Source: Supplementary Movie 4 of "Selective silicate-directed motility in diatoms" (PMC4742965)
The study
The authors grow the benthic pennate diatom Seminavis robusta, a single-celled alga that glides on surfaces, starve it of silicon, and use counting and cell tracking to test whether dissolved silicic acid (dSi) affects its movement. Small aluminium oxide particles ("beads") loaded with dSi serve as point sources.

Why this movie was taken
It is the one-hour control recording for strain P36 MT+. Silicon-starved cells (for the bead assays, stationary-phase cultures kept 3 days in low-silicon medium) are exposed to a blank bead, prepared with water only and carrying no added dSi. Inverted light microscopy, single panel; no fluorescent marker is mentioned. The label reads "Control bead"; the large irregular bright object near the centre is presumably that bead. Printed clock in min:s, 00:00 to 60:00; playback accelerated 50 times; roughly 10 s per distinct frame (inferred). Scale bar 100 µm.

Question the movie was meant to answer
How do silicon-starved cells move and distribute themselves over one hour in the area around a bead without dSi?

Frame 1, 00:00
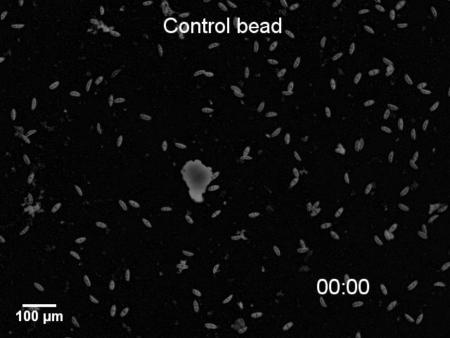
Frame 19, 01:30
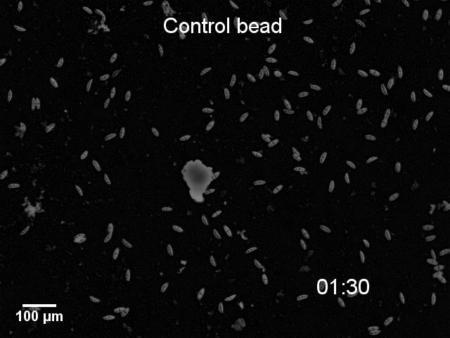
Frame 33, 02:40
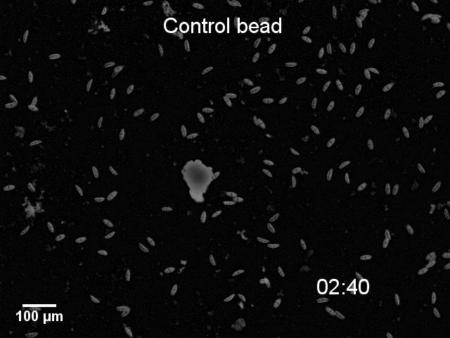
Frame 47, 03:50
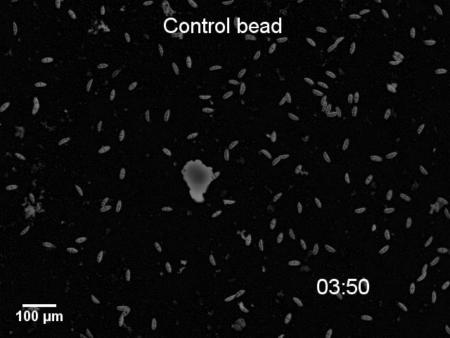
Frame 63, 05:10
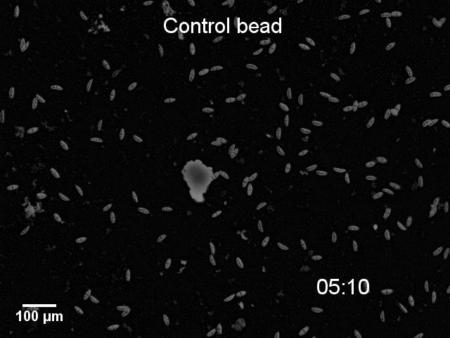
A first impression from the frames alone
Long rests mostly start in the first quarter hour and end one by one, with few replacements. Following single resters through the close-ups adds to the rise and fall in the resting share. Several stop between about 03:00 and 15:00 and then hold place and angle for tens of minutes. They vanish at scattered times: one crowded-area cell between about 38 and 41 min, another at about 41-43 min, its lower neighbour between 44:30 and 46:20, one near the top of the area at about 48 min, one further right between 54:50 and 56:30, and one left of the contact site between 56:30 and 58:20. Few comparable new long rests start after about 17:00 in this region. So the late rise in mobility looks like a fixed early cohort draining away, not a synchronous switch-on. A cohort could arise if handling or fresh mucilage makes cells stick early, or if starved cells shift from a settle-prone to an explore-prone state. Identities are inferred from unchanged place and angle in sampled frames.

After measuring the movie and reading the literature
Gliding diatoms park early, then leave singly
In one hour-long control film of silicon-starved diatoms, 66 of 93 long stops had begun by 15 minutes, and the stopped cells left one by one, apparently about twice as readily after 35 minutes as before.

Limits first. One field in one well carries this result: 0 of 2 other analysed movies repeats the early wave, no second hour-long blank control exists, and handling, light and feeding could not be varied. The cause is untested.

Benthic diatoms glide and pause. In this blank-bead film of silicon-starved Seminavis robusta, the first reader saw long pauses beginning early, ending singly, and rarely being replaced. I measured rests across the field in every distinct 10-second frame, merging fragments and removing double counts.

The pattern holds. Of 93 rests of five minutes or more, 66 began by 15 minutes, 24 of them already under way at the first frame. Cells resting rose from 21 to 61 by 12-15 minutes, stood near 53 at 33-36, and fell to 24. Leaving out those 24, moving cells began rests 3.7 times more often before 15 minutes than after (42 versus 27 starts, p=8e-8). In the reader's region ten rests began by 15 minutes and none from 15 to 50, but only three of ten end times fall inside the reader's intervals. Reversed-time, stricter and detector-free measures agree. Ends are scattered: the largest two-minute cluster is 7 of 53 (p=0.55); an earlier apparent burst came from duplicates.

The interpretation is partly right. An early cohort exists (40 of 52 resters at 35 minutes), but it does not simply drain. Release about doubles after 35 minutes (25 versus 39 ends, p=0.008), a break chosen after seeing the data. A post hoc fit favours clock time over age of rest (odds times 3.0, bootstrap 1.8-5.3; age 0.93), yet the two are correlated and the age-by-clock counts are small and uneven.

The simplest account is temporarily raised stopping near the start and later raised restarting, cell by cell. Handling or new light could cause the first; that is inference. A settle-prone subgroup being used up could also explain the falling stop rate. Against a general effect, the same strain around a silicate bead has no front-loading and flat release, though silicate may alter this; the other strain's ten-minute blank movie has most resters from the outset.

The paper reports motile share before and one hour after blank addition (Fig. 1b) and bead-centred counts and tracks over ten minutes. Its Movie 5 legend notes stopping around 25 minutes with silicate; the blank movie has about 38% in long rests then, a useful caution. The papers opened gave no such rest kinetics in the passages read. Modest interest.

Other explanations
1. Pure cohort drain at constant release (reader's version). For: 25 of 39 releases from 35 min are early starters. Against: release rate doubles (post hoc break), plateau at 15-35 min. 20%.
2. Settle-prone subpopulation used up by about 12 min. For: stop rate falls among cells still moving. Against: does not predict higher later release; moving cells were not tracked by identity. 25%, compatible with a separate late rise.
3. Constant rates plus finite-film censoring. Against: the drop survives for 5 and 10 min rests within fully observable start windows. Below 3%.
4. Artefact of dimming, focus or segmentation. For: counted cells fall 164 to 129, debris brightness varies 59-75. Against: reversed and stricter detectors and pixel overlap agree. 3%.
5. Synchronous restart. For: a first cluster near 35 min. Against: vanished after removing duplicates, p=0.55. 3%.
6. Trace silicate or chemical leak from the bead. For: dSi stops cells (Fig 1b). Against: starts not enriched near the bead; the dSi movie shows less early stopping. 5%.
7. Local peculiarity of one well or field. Cannot be excluded; about 40% as the reason the wave is absent elsewhere.
Rivals 1, 2 and 7 overlap with the main reading, so the figures do not sum to 100.

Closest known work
Nearest: PMC4742965 (source, opened): same cells and movie; endpoint motile share and 10-min tracks, no rest kinetics. What is left as new is the timing of rest starts and ends in one control film. PMC6460271 (opened, keyword passages): S. robusta, phosphate beads, blank controls watched for 1 h; speeds over an hour with no significant control trend in the passages seen; rest durations not seen there. PMC6331598 (opened, keyword passages): dSi versus pheromone choice, about 10 min; accumulation and speed; a search for resting, immotile, stopped and acclim gave no match. PMC11962607 (opened, keyword passages): gliding of five species including Seminavis; cells settled for a day before imaging; no time-varying stopping rate in passages seen. Abstract openings only, not opened: PMC10864569 and PMC12216474 (light-driven motility), PMC10547550 (trails and speed).

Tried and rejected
Apparent release burst at 35-37 min (p=0.008): duplicate anchors on the same cells; after removal p=0.55. First counts of checks were inflated by duplicates (135-136 versus 93 rests of 5 min or more) and understated the fall in stopping. Repeated frames, drift, brightness and threshold checked. Direction bias checked by reversing time. Bead-centred cause: starts before 15 min by distance (1,4,10,22,29 in widening rings) roughly follow field area. Speed loss: mover speed only rises modestly. Not done: tracking identities of moving cells, one-to-one matching to the reader's cells, spatial clustering, analysis of S4 and S7, prespecified change-point test.

